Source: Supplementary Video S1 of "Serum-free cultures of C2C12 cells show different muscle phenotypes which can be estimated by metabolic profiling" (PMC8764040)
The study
The authors grow C2C12 cells, a mouse myoblast line, for 7 days in different media with and without animal serum (plain DMEM, DMEM with serum, DMEM with the serum substitute B27, and the chemically defined medium AIM-V). They compare growth, differentiation into myotubes and metabolism.

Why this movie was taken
It is one of three movies, one each for AIM-V, B27 and serum, used to assess muscle contraction at day 7 as part of the check on differentiation. This one is the AIM-V culture, identified from the supplement's list and the file order; the frames do not name the medium. Cells were seeded on ECL-coated plates, grown for 2 days, then kept 5 more days in fresh AIM-V to form myotubes. Single panel, phase-contrast, 10x objective, no fluorescent marker; colour carries no label information. It was recorded with Bandicam screen-capture software, whose watermark is at the top. Red scale bar 100 µm. Frame interval and duration are not stated; about half the frames are duplicates.

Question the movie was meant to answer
Do myotubes grown in this medium move, and if so where in the field, how often and how strongly?

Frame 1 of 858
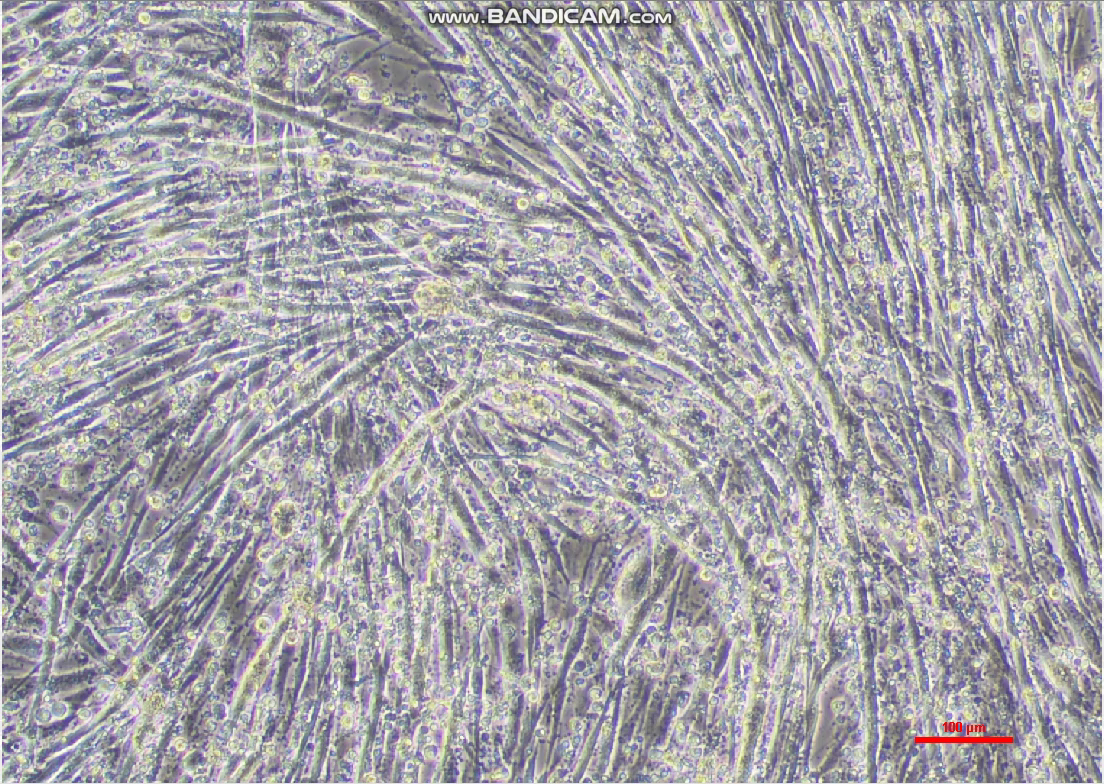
C2C12 myoblasts in this culture, taken to be the AIM-V one, have built a dense sheet of long, myotube-like fibres by day 7. When mitogens fall and cells crowd, myoblasts are known to leave the cell cycle, switch on myogenin, and fuse through myomaker and myomixer into myotubes that then assemble sarcomeres. Here many fibres run for hundreds of micrometres, roughly 10-20 µm wide, packed side by side in parallel on one flank and sweeping into arcs that converge near the centre. Such swirls are typical where confluent myoblasts align with neighbours before fusing. Phase contrast alone cannot show nuclei or striations clearly here, so fusion and sarcomeres remain inferred. Small gaps hold flat, spread cells, probably unfused myoblasts, and many round, refractile bodies on top are probably detached or dying cells and debris.

The experiment asks whether this tissue works as muscle. In a mature myotube, depolarisation acts through Cav1.1 to open RyR1, calcium leaves the sarcoplasmic reticulum and binds troponin, and myosin pulls on actin; without nerves, some myotubes fire spontaneously. A contraction would shorten a fibre along its axis, tugging attached neighbours and debris, then relax. A single frame shows only the differentiated form, not yet activity.

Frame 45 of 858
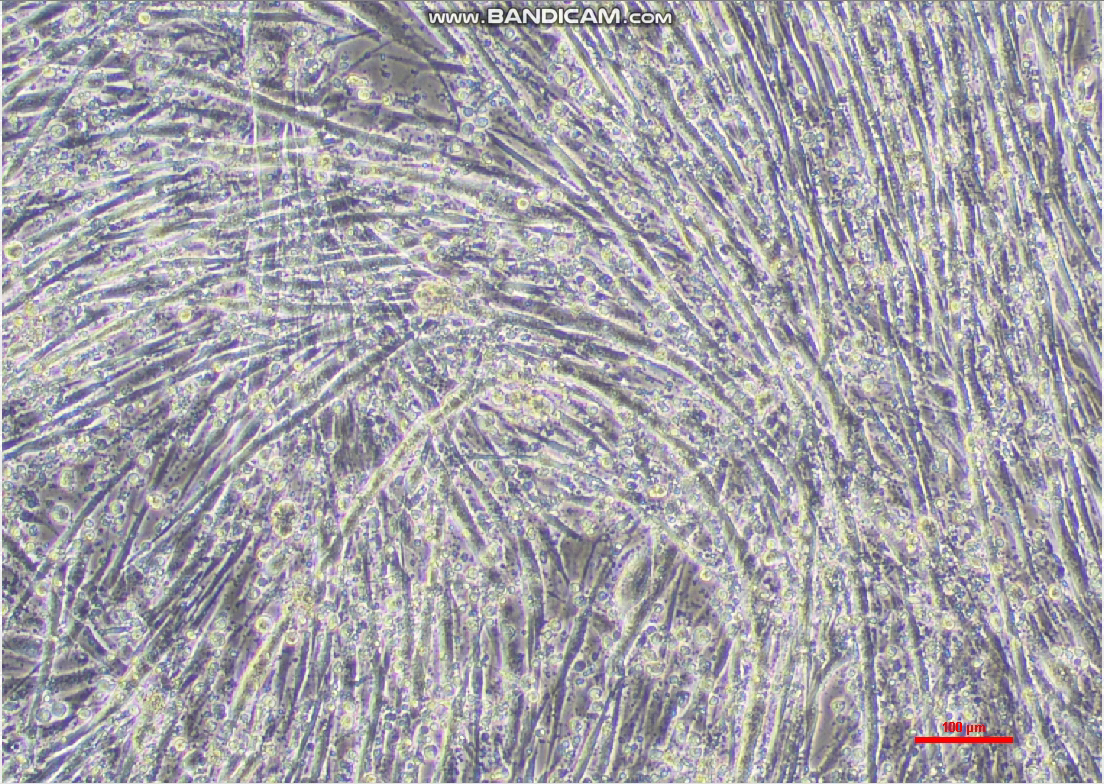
A narrow strip of muscle at the centre of the swirl is already twitching: it contracts and relaxes four times over this interval, about once every nine to ten frames. The strip runs from the fan of fibres below the thick slanting fibre, across that fibre's upper end, towards the arc beside the granular clump. In each twitch, points above and below the crossing move towards it by a little under a micrometre and then return, as expected if a contractile segment between them shortens. No nerve is present and no stimulus is stated, so this is probably spontaneous activity: the fibre's membrane fires or its stores release calcium, and myosin pulls until calcium is pumped back.

The rest of the sheet does not move with the beat. The movement is small enough to be lost when still frames are compared, but it repeats and reverses, which image flicker would not do at one site.

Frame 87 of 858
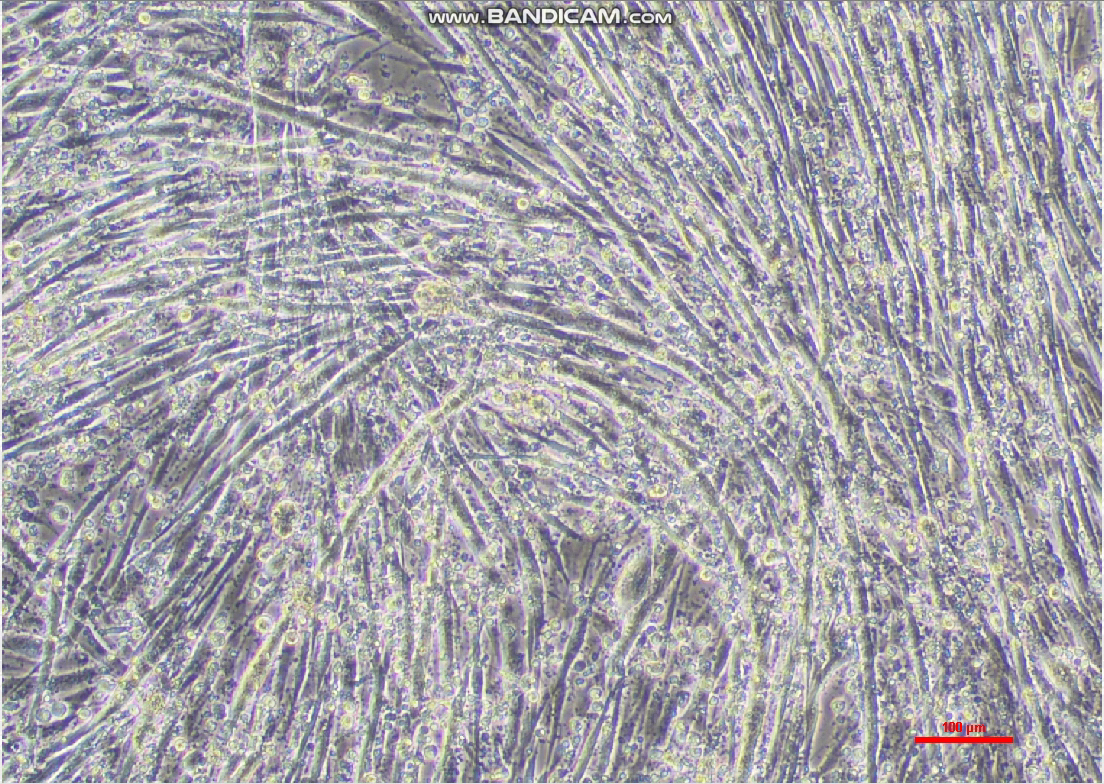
The strip at the swirl's centre twitches five more times, again about every nine to ten frames, so the activity is a steady rhythm. An even beat without a nerve suggests that the fibre brings itself back to threshold after each relaxation. In primary mouse myotubes, spontaneous contraction without nerves has been linked to changes in internal calcium, and embryonic acetylcholine receptors that open on their own, helped by an agonist released by the myotubes, sustain this activity (PMC6190753). Which of these sets the pace here is a guess, because phase contrast reports neither calcium nor voltage.

The parts of the strip above and below the upper end of the slanting fibre move at the same moment and in opposite directions, both inward. They therefore behave as one contracting unit, with its still point near the crossing. A wave slow enough to follow at this sampling would have moved one end before the other.

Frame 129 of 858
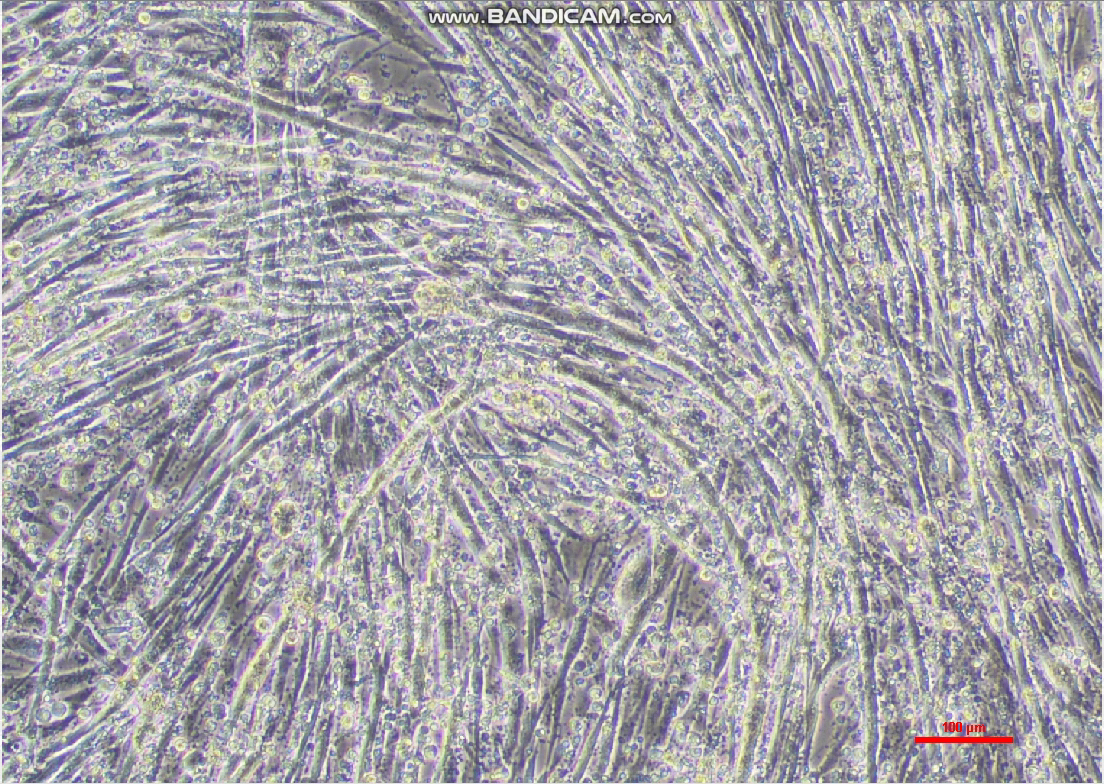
The strip twitches four times in this interval, and its direction identifies the mover better than brightness does. The thick slanting fibre is not contracting as a whole. It moves only near the crossing, where it is carried along by up to about 0.4 µm, while its lower half stays still. The larger movement follows a steeper path, from the upper fan of fibres, past the slanting fibre and up towards the arc. The active cell is therefore probably a thinner myotube crossing under or over the slanting one, although phase contrast cannot show which lies on top.

The large round body beside the lower part of the slanting fibre does not move with the beat, and the parallel bundles are equally still. A twitch in one myotube is thus felt only by cells touching it, and adhesion to the plate and neighbours absorbs the rest.

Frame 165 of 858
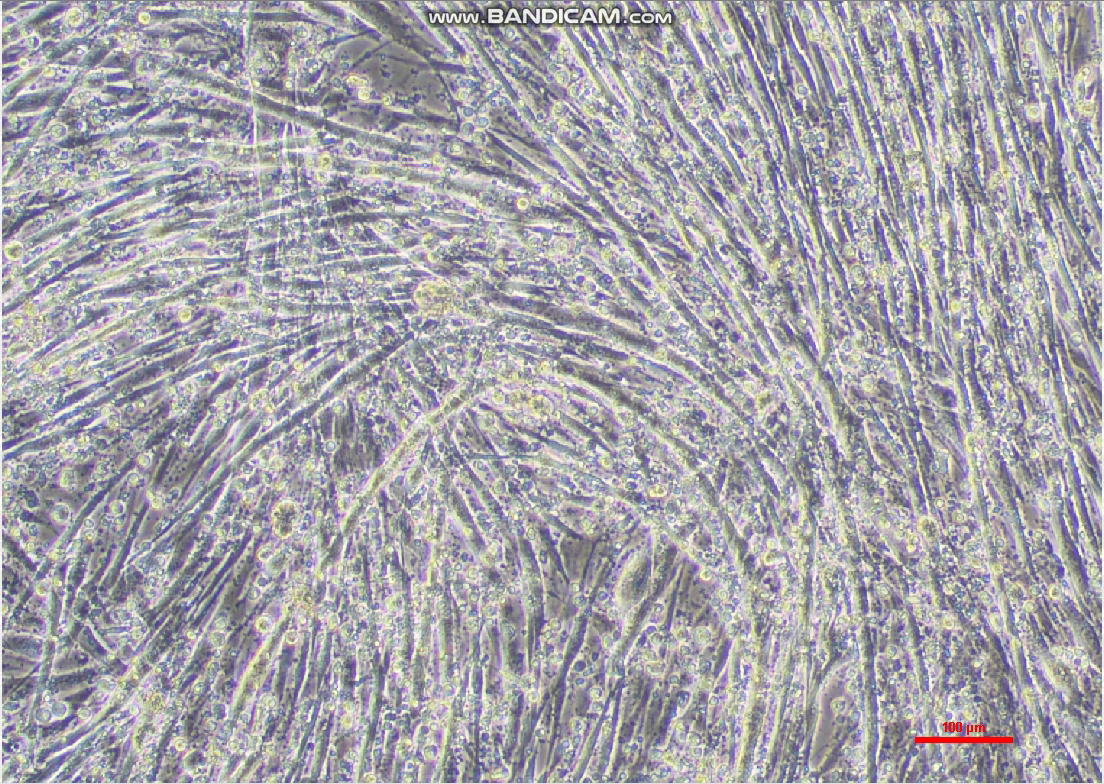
The strip at the swirl's centre completes four more twitches, and the shape of each one is that of a muscle twitch. It shortens within about two to three frames, gives way over the next few, and lies at rest for roughly a third to a half of the nine-to-ten-frame cycle. A quick pull with a slower return fits a brief calcium pulse that binds troponin and is then cleared by SERCA while cross-bridges let go.

The strip returns to nearly the same rest position before each new beat, so the twitches do not fuse into a lasting contracture. At this pace the fibre has time to clear most of its calcium between beats. Calcium itself is not visible, so this sequence is inferred from the movement. The other fibres in the lower part of the swirl keep their lengths and spacing apart from those pulled by the strip.

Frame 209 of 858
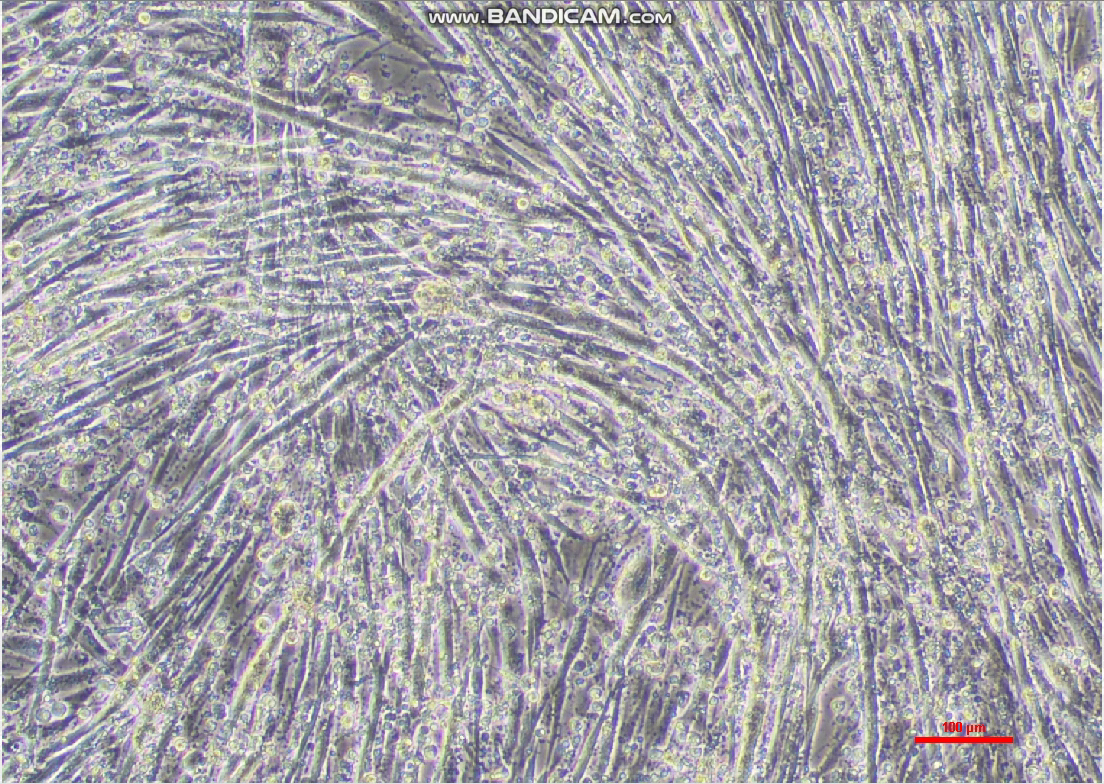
The strip twitches five times, with a steady but small stroke. The two most mobile points lie about 100 µm apart, above and below the crossing, and each moves inward by roughly 0.7 µm, so the segment between them shortens by about one to one and a half per cent. The true shortening of the active fibre could be larger, because still cells overlap it and dilute the measured movement.

A stroke this small does not mean weak myosin. A myotube glued along its length to ECL-coated plastic and to its neighbours spends most of its force straining those attachments, and only the remainder appears as shortening. Force is therefore not measured here, only the distance moved. The lower part of the slanting fibre and the round body beside it show no share of the pull, so the load is taken up close to the strip.

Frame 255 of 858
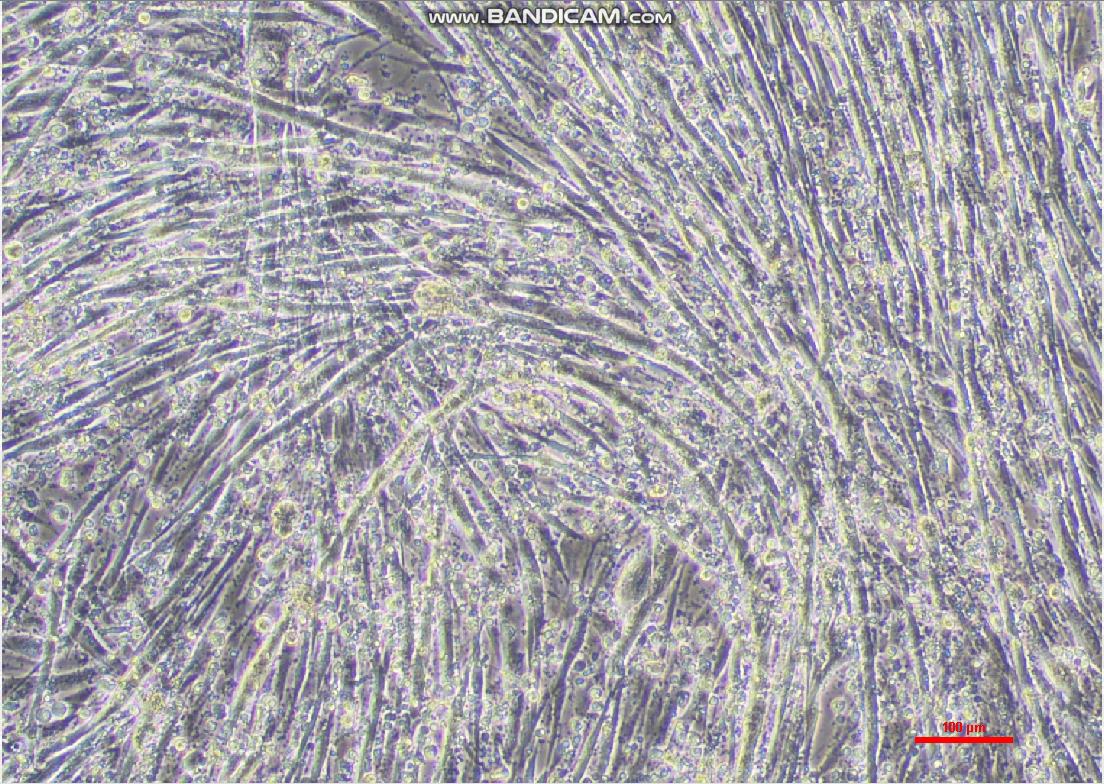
The strip contracts five times, and its movement shows nearly isometric work. Its middle part shortens, but displacement fades away from the two mobile points until the tissue about 150 µm to either side of the crossing hardly moves. If the same myotube reaches that far, its far ends are anchored and its outer parts are stretched each time the middle pulls in. In such a fibre, force builds with little change in total length, and only an internal shift reveals the beat.

That arrangement is common for myotubes on a stiff dish and helps explain why a working fibre can look still. It also gives a return force: the stretched outer parts and the strained attachments pull the middle back out once myosin releases. Whether the outer parts belong to the same cell or to passive neighbours cannot be decided without a membrane or myosin stain.

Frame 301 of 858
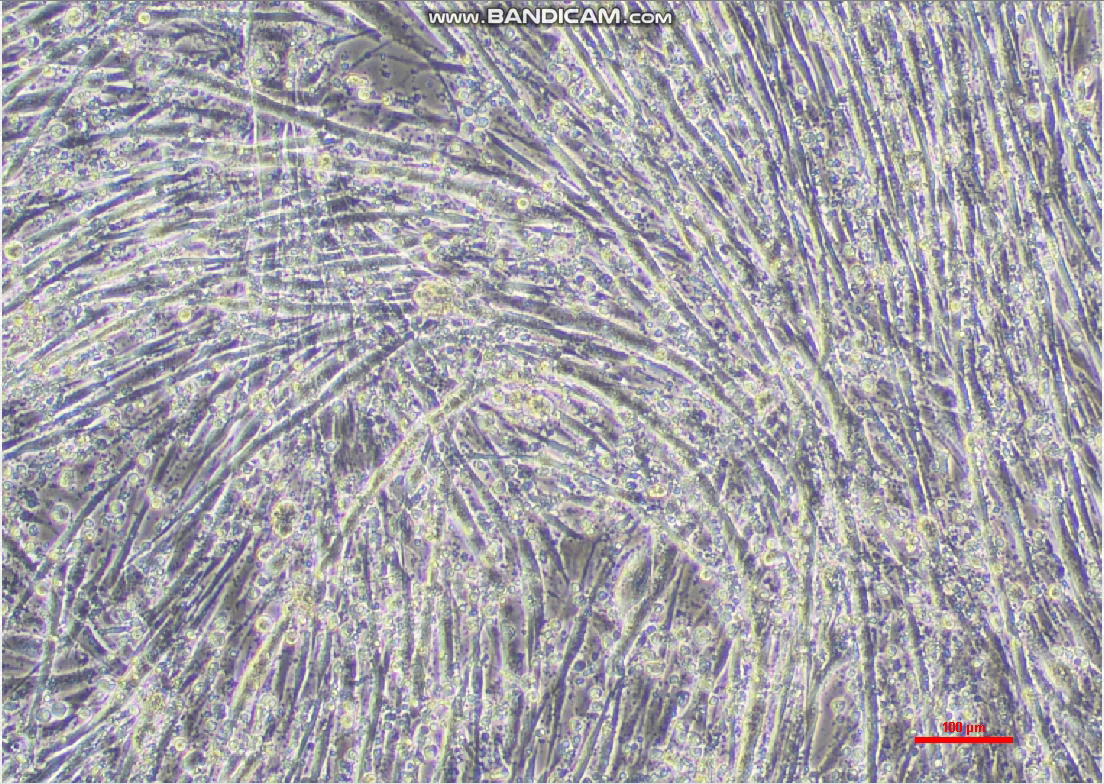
The strip at the swirl's centre fires five more times, while the parallel bundles on the opposite flank stay still. The activity belongs to one site and is not shared across the sheet: tissue moving with the beat covers only about two per cent of the field. Heart cells would pass such a rhythm on through gap junctions. Skeletal myotubes usually act more singly at this age. In primary mouse cultures, isolated contractions appear at 4-7 days, and activity across the culture becomes synchronised only weeks later (PMC6190753).

Some electrical spread between neighbours may still occur. In primary rat myotubes, small subthreshold potentials have been explained by current leaking between coupled fibres, too weak to make the next one fire (PMC5095645). Quiet neighbours here would fit either no coupling or coupling below threshold, or fibres that cannot contract.

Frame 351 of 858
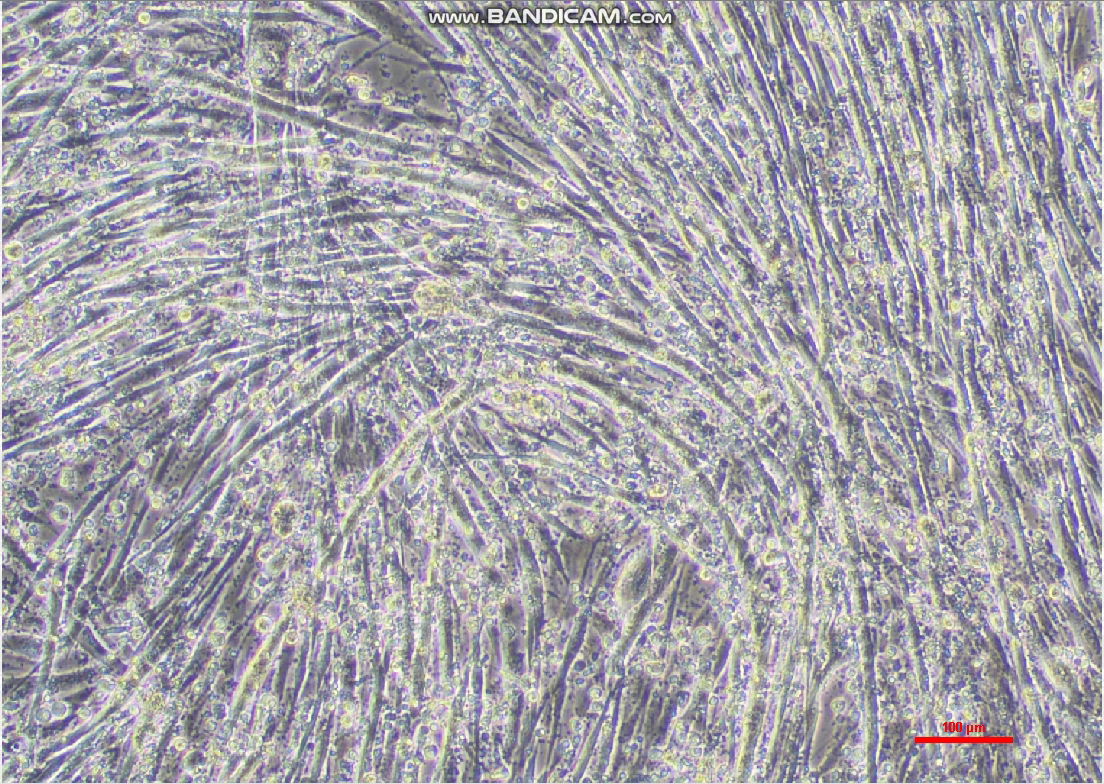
The strip keeps its rhythm with five twitches, but none of that pull reaches the cell-poor gap beneath the arc. The gap is a useful place to look, because fibres crossing it probably have fewer neighbours holding them sideways, so a given force should displace them further. The thin fibres there keep their paths, and the pear-shaped swollen body tapering into one of them keeps its outline and position. They lie beyond the active strip's reach and show no rhythm of their own.

That swelling may be the end of a myotube that lost its grip and recoiled, or a rounded cell lying over a fibre; phase contrast cannot tell which. If it is a recoiled end, the retraction happened before this interval and could reflect passive tension as easily as contraction. With a neighbour working nearby, the stillness of the gap fibres points to differences between individual fibres in excitation, maturity or anchorage.

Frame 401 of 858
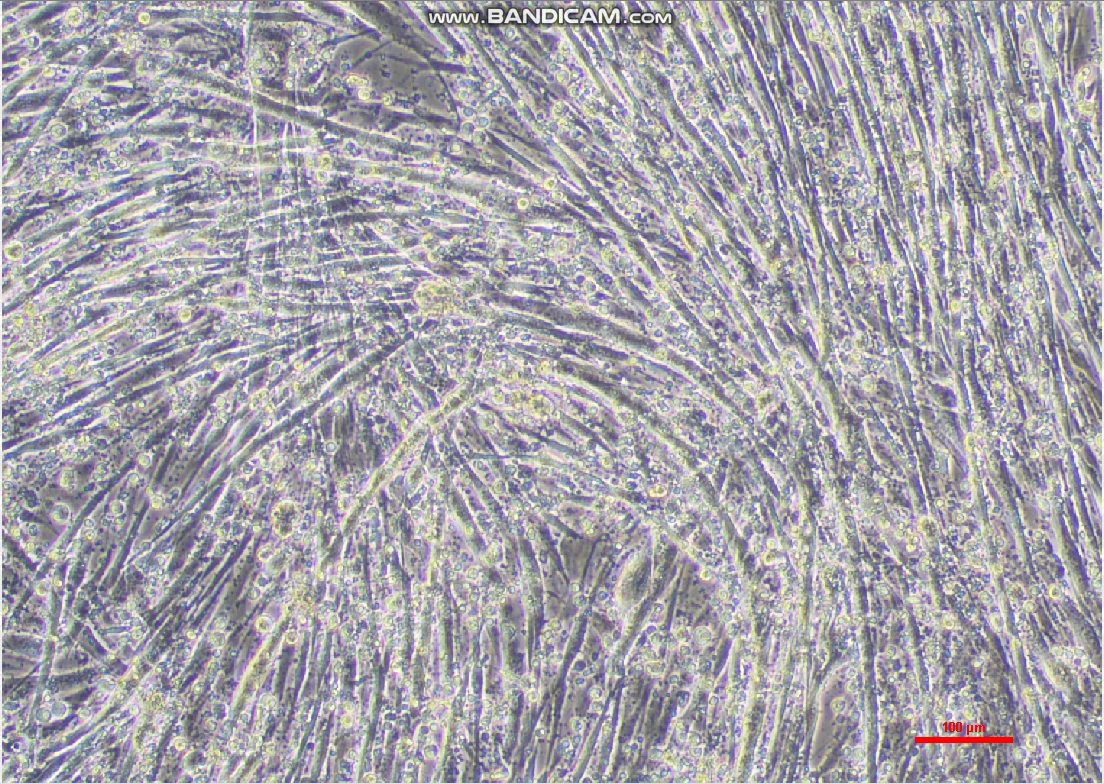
The strip contracts five times, and the fibres fanning out beneath the slanting fibre's upper end are tugged with it. Their upper tips move inward and return in step with the strip, and this movement shrinks steadily along the fan until it is lost. Such a graded fall is what passive dragging looks like: cells joined to the active fibre, or to matrix around it, follow it in proportion to how closely they are attached. Fibres firing for themselves would be expected to have their own strong points of movement.

The small refractile bodies lying on the strip ride with it too, so at least some are stuck to it or held in the matrix around it. The pear-shaped body in the gap and the large round body near the slanting fibre stay out of the beat. The fibres keep continuous edges, without new blebs or breaks, so repeated pulling is not visibly tearing the sheet here.

